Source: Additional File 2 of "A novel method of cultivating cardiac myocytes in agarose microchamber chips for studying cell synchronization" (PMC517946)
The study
The authors melt holes and narrow channels into a 5 µm agar layer on a chip with a focused 1064-nm infrared laser, place single ventricular cardiac myocytes from 1- to 3-day-old Wistar rats in the holes by micropipette, and record their spontaneous contractions to study how the beating of neighbouring cells is related.

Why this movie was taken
It shows the more complicated network, four cells treated as two sets of two, for comparison with a movie of two single cells. It is one phase-contrast view, with no fluorescent marker and no drug treatment: four chambers at the corners of a rectangle, joined by microchannels along its sides. The paper does not say which chambers form each set. The matching figure is at 24 h of cultivation, 37 °C. Video was analysed every 1/30 s, using changes in cell size as the measure of contraction; the movie's playback speed, exact time relative to contact and scale are not given.

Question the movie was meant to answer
How does each cell in the four-chamber network beat, and how does its rhythm relate to that of the others?

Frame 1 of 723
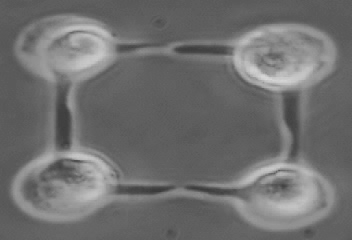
Four neonatal rat ventricular myocytes each sit in their own agarose chamber, confined so that any influence of one on another should act mainly along the channels. Neonatal myocytes in culture commonly fire by themselves: each action potential opens L-type calcium channels, calcium entry triggers release from the sarcoplasmic reticulum, myofibrils shorten, and SERCA and Na/Ca exchange then clear calcium so the cell relaxes. When such cells touch, connexin43 gap junctions can pass depolarising current, letting a faster cell pace a slower one. The movie tests whether these four share one rhythm, split into pairs or beat independently.

Here all four cells are still thick and rounded, with bright phase halos and granular interiors, so they have spread little. One nearly fills its chamber; its neighbour across the long channel leaves a crescent free. The cell diagonally opposite that neighbour tapers into the mouth of the other long channel, perhaps the start of a process. Both long channels pinch midway, and the short ones stay open but uneven. Phase contrast cannot tell whether thin processes fill them or agar simply narrows them, so contact, let alone junctional coupling, is unproven. A single frame cannot give contraction phase; this one serves as the reference shape for each cell.

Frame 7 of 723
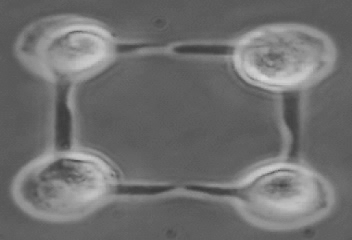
The tapered myocyte and its partner across the short channel, the cell filling its chamber, relax together here, ending a twitch already under way at frame 1. In the tapered cell the kinked dark fold under the margin facing the short channel is sharpest near frame 3, is about halfway released by frame 5 and is close to an even arc by frame 7, while the dark granular region becomes more compact. The chamber-filling cell's granule pattern returns to its resting form over the same frames. A change of a few frames suits myofibrils letting go as calcium is pumped away, and is far too quick for spreading or crawling. The tapered cell's outer outline and its taper into the long channel hold nearly still, as expected if a rounded, walled-in cell mainly shifts its contents.

The crescent-leaving myocyte and the granular one stay at rest throughout, so the first relaxation is shared by one pair and not by all four. One shared twitch is consistent with excitation passing along the short channel, but repeated beats are needed to exclude coincidence, and the channel still shows no resolved contact.

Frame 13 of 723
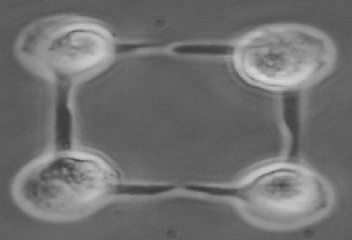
The crescent-leaving myocyte and the granular myocyte at the other end of its short channel both probably move mechanically here, close together in time. The granular cell goes first: between frames 8 and 11 its smooth dark interior breaks into coarser, distinct granules, and the fold beneath its channel-facing margin sharpens. By frame 12 its partner's curled interior has rearranged too, with a dark granular patch emerging at its inner edge. Both outlines barely move, as expected if myofibrils shift the contents and thickness of a rounded, walled-in cell. The speed suits contraction or relaxation, but the phase is unclear, and video compression could sharpen texture and blur the order.

The tapered cell and the one filling its chamber show no matching change, so these two moved without them. One near-coincidence could be a conducted beat through gap junctions, or chance between independent pacemakers. Only a repeated, constant lag would favour coupling, and the channel still shows no clear cell contact.

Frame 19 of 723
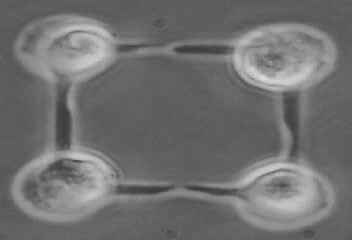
The granular myocyte and its crescent-leaving partner both relax here, completing one twitch each. Both stay close to full shortening from frame 13 to 15. By frame 17 the granular cell's coarse granules have largely blurred, with about a third of the movement left, and the partner, about halfway back, is losing its dark inner patch. By frame 19 both are nearly at rest, with a small tail still to go. Because each cell left its earlier appearance only briefly and then returned, the intervening state was probably contraction, ended by SERCA and Na/Ca exchange clearing calcium. This return also makes a compression artefact unlikely.

The granular cell again runs slightly ahead, so excitation could be passing to its partner along the short channel, but one beat with a lag of about one frame cannot establish coupling.

The tapered cell and the chamber-filling cell stay quiet. The tapered cell has kept its smooth arc since about frame 7, longer than this whole twitch lasted, so its earlier step was the end of a relaxation. Two pairs of cells have now each twitched once, at different times.

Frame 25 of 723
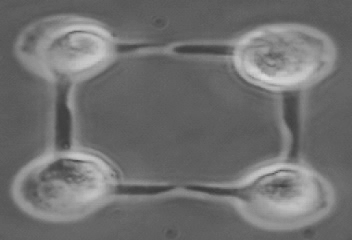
The tapered myocyte and its partner across the short channel, the cell filling its chamber, contract together here. In the tapered cell the smooth arc under the margin starts to kink about frame 21, and by frame 23 it is sharply folded and the dark granular region has spread toward the long channel. This is the shape it had at frames 1-3, so the kinked state is probably systole and the earlier smoothing was relaxation. At frame 25 it is past its peak but still mostly shortened, while calcium keeps cross-bridges active.

The chamber-filling cell's granules and streaks shift on the same frames: its half-rise falls within about a quarter of a frame of the tapered cell's, so I cannot see a leader. Twice now, at frames 1-3 and 21-23, these two have moved as one, as expected if action potentials cross the short channel almost without delay, although no contact is resolved there.

The granular and crescent-leaving cells remain at rest, about ten frames after their own shared twitch. The four therefore do not share one beat. Two pairs, each joined along a short channel and each with its own timing, are the best reading so far.

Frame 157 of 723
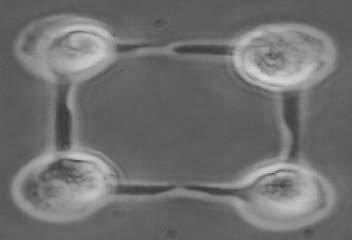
The four myocytes keep beating as two separate pairs, each joined along a short channel and each with its own rhythm. The tapered and chamber-filling cells begin contracting at about frames 47, 70, 89, 116, 137 and 154, always within a fraction of a frame of each other. The granular and crescent-leaving cells begin at about frames 38, 72, 107 and 144, with the granular cell ahead by roughly one frame each time. The tapered pair thus beats every 16-27 frames, and the granular pair only every 28-38, its intervals lengthening. At frame 157 the tapered pair is shortened while the granular pair rests.

A close, repeated lag within each pair is what gap-junction coupling would give, with the granular cell possibly pacing its partner. Between pairs the order keeps changing and six beats meet four, so no fixed conduction delay links them. Any current crossing the long channels must be too weak to capture the other side, though it could still nudge the irregular intervals.

The contents of each long channel shift faintly with the nearer pair's beat, which suggests cell processes, or agar pulled by the cells, on both sides of the pinch. No cell visibly spreads and no junction is resolved.

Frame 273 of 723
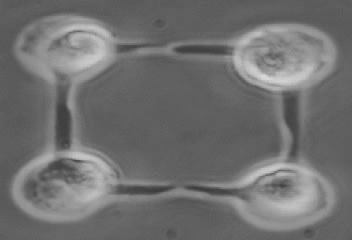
The two pairs fall into step here, and all four myocytes begin to beat together. Around frame 173 the granular and crescent-leaving cells still contract alone, with the tapered and chamber-filling cells following about five frames later, near 178. At about frames 200-201 all four start contracting within one frame of each other, and they do so again near 226, 249 and 269. At frame 273 all four are partway through relaxing from the same beat.

The slower, granular pair makes most of the adjustment: its interval falls from almost 38 frames before 145 to about 29, 27, 26, 23 and 19, while the tapered pair stays near 21-26. That is how a faster pacemaker captures a slower one through gap junctions, depolarising it to threshold early. The granular pair nevertheless starts slightly first on several joint beats, so it is not simply following, and mutual entrainment fits better than one-way pacing.

The change comes over a few beats, with no process seen crossing the pinched long channels and only slow drift in the resting shapes. A connection too fine to resolve, or strengthening junctions in one already present, could explain it, but four joint beats are still few.

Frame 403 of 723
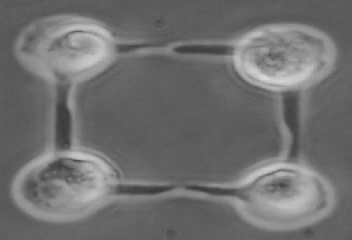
All four myocytes now contract as one unit through every beat of this stretch, at about frames 292, 315, 336, 359, 378 and 398. At frame 403 all four are about half relaxed. The pairs differ in starting time by little more than one frame, even though the interval varies from about 18 to 24 frames. Because irregular intervals are shared beat for beat, chance agreement between pacemakers of similar rate is a poor explanation. The four cells are most likely coupled electrically, with current through gap junctions bringing the later pair to threshold soon after the earlier one fires.

No single pair leads. The tapered and chamber-filling cells start marginally first on some beats, while the granular and crescent-leaving cells are about one frame ahead near 359 and 398. Within the tapered pair the two cells remain inseparable, and within the granular pair the granular cell still tends to go first. A changing leader suits mutually coupled pacemakers, whichever reaches threshold first capturing the rest.

The chambers and channels look the same, so whatever carries the excitation between pairs is not resolved by phase contrast.

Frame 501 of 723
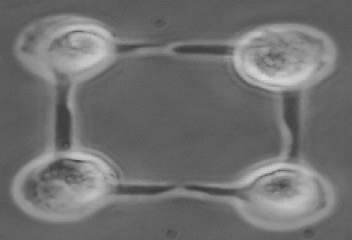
The four myocytes stay locked together, contracting at about frames 420, 444, 470 and 496, and at frame 501 all four are partway through relaxing. Both pairs start within one frame of each other on each beat. The tapered cell's fold kinks, the granular cell's granules coarsen, the crescent-leaving cell's inner patch darkens and the chamber-filling cell's streaks shift, all in the same frames.

The shared interval lengthens from about 20 frames just before 403 to about 22, 25 and then 26. All four slow by the same amount on the same beats, while each twitch remains brief, so the extra time lies in diastole: the network's pacemaker depolarisation is taking longer to reach threshold. A common influence such as temperature could lengthen every cell's interval, but it would not by itself hold their contractions within one frame. Coupling explains that better, since a delay in whichever cell fires first delays them all.

The granular pair is slightly ahead near 420 and the pairs are indistinguishable after that, so a fixed pacemaker site is still not evident. Cell outlines and channels are unchanged, and no new contact is visible.

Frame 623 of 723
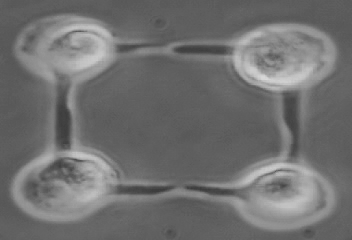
The four myocytes keep their common rhythm through its least regular stretch. They contract together at about frames 527, 553, 574 and 594, and start again at 623. The shared interval jumps to about 32 frames, shortens to about 26 and then 20-21, and lengthens again to about 29. All four cells make each long pause and each quick beat together, which is difficult to explain without coupling. The twitches stay brief, so the variation lies mainly in diastole, probably in how quickly the leading cell depolarises to threshold.

Frame 623 catches a beat beginning. The granular cell is nearly three-quarters of the way into its contraction, its crescent-leaving partner is about half, and the tapered and chamber-filling cells are only about a third. The granular pair therefore leads this beat by about one frame, and its excitation probably crosses a long channel to reach the other pair. On other beats in this stretch the pairs start almost together, so the lead is not constant.

Cell outlines and channels match their earlier appearance, so the connection that holds the pairs together remains below what phase contrast resolves.

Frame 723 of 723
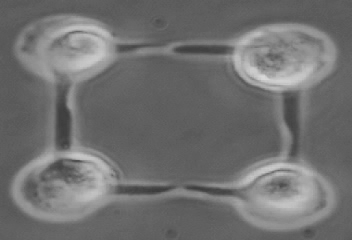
All four myocytes finish the movie still beating as one. After the beat at frame 625 they contract together at about frames 648, 668, 692 and 710, and by 723 all four are at rest. The last beat is typical: every cell is nearly still at 707, fully shortened at 711, releasing by 713-715 and almost flat by 719. Contraction and most of relaxation fit within about nine frames, so calcium clearance remains quick.

The shared interval runs about 25, 20, 24 and then 18 frames, so the rhythm is irregular and not steadily slowing. The final pause is among the shortest of the movie. The pairs begin within about half a frame of each other on these beats, with no consistent leader. Repeated agreement on unequal intervals is strong evidence for coupling among the four, most likely through gap junctions, although nothing here images a junction or the current through it.

The cells have neither visibly spread nor made a new resolved contact. The lasting change is functional: two pairs that began with separate rhythms now share one.

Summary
Four neonatal ventricular myocytes start as two independent pairs and become one synchronized network. The tapered and chamber-filling cells, joined by one short channel, contract within a fraction of a frame of each other. The granular and crescent-leaving cells, joined by the other, also contract together, the granular cell about one frame ahead at first. Until about frame 195 the tapered pair beats every 22 frames on average and the granular pair about every 32, in changing order. From about frame 201 to the end all four contract together on 23 successive beats, the pairs never more than about two frames apart.

The rhythm stays irregular, with intervals of about 18-32 frames, but the irregularity is shared. Known excitation-contraction coupling explains each brief twitch: calcium entry and release shorten the myofibrils, and calcium removal relaxes them. No cell visibly spreads and no new contact is resolved.

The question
The movie answers it well. Each cell beats repeatedly: 32 beats in each cell of the tapered pair and 29 in each of the granular pair. The two sets are the pairs along the short channels. They are internally synchronized from the start and lock to each other near frame 201, the granular pair's interval having shortened from about 38 frames to 27. Shuffling the tapered pair's later intervals makes only about a quarter of granular-pair beats coincide, against all 23 observed, so chance is unlikely. Coupling is the best explanation, but whether it is by gap-junction current, fine processes or mechanical pull is not shown. Neither pair leads consistently. In the companion two-cell movie one cell is silent for nearly 200 frames before the two beat almost one-to-one, so synchrony can also emerge during recording there.

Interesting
1. The joint interval averages about 23 frames, close to the faster pair's earlier rate. Two-cell work found that cells tend to adopt the steadier rhythm, not necessarily the faster (PMC5684290), and mouse clusters brought together slowed (PMC8178324). Here the two pairs were similarly irregular (about 12-14% variation), so steadiness predicts little, and synchrony did not lastingly reduce the variation. The rate match is fairly certain, its rule is not. Repeating this with pairs of deliberately different rate and steadiness would test it.

2. Before locking, the contents of each long channel moved faintly with the nearer pair, on both sides of the pinch. Processes may already have approached or touched, with junctions strengthening until current could capture the other pair. Similar cells synchronized about 90 minutes after contact (PMC1164432). Confidence is low, since pulled agar would look similar. Membrane dye, connexin43 staining and a gap-junction blocker near the transition would distinguish these.

3. After locking, the crescent-leaving cell's lag behind the granular cell roughly halves, and is longest when the granular pair leads. Excitation may sometimes reach it from the chamber-filling cell along the other long channel, so waves could run either way round the ring. These differences are under one frame, so this is a guess. Fast voltage imaging, then cutting each long channel in turn, would test it.

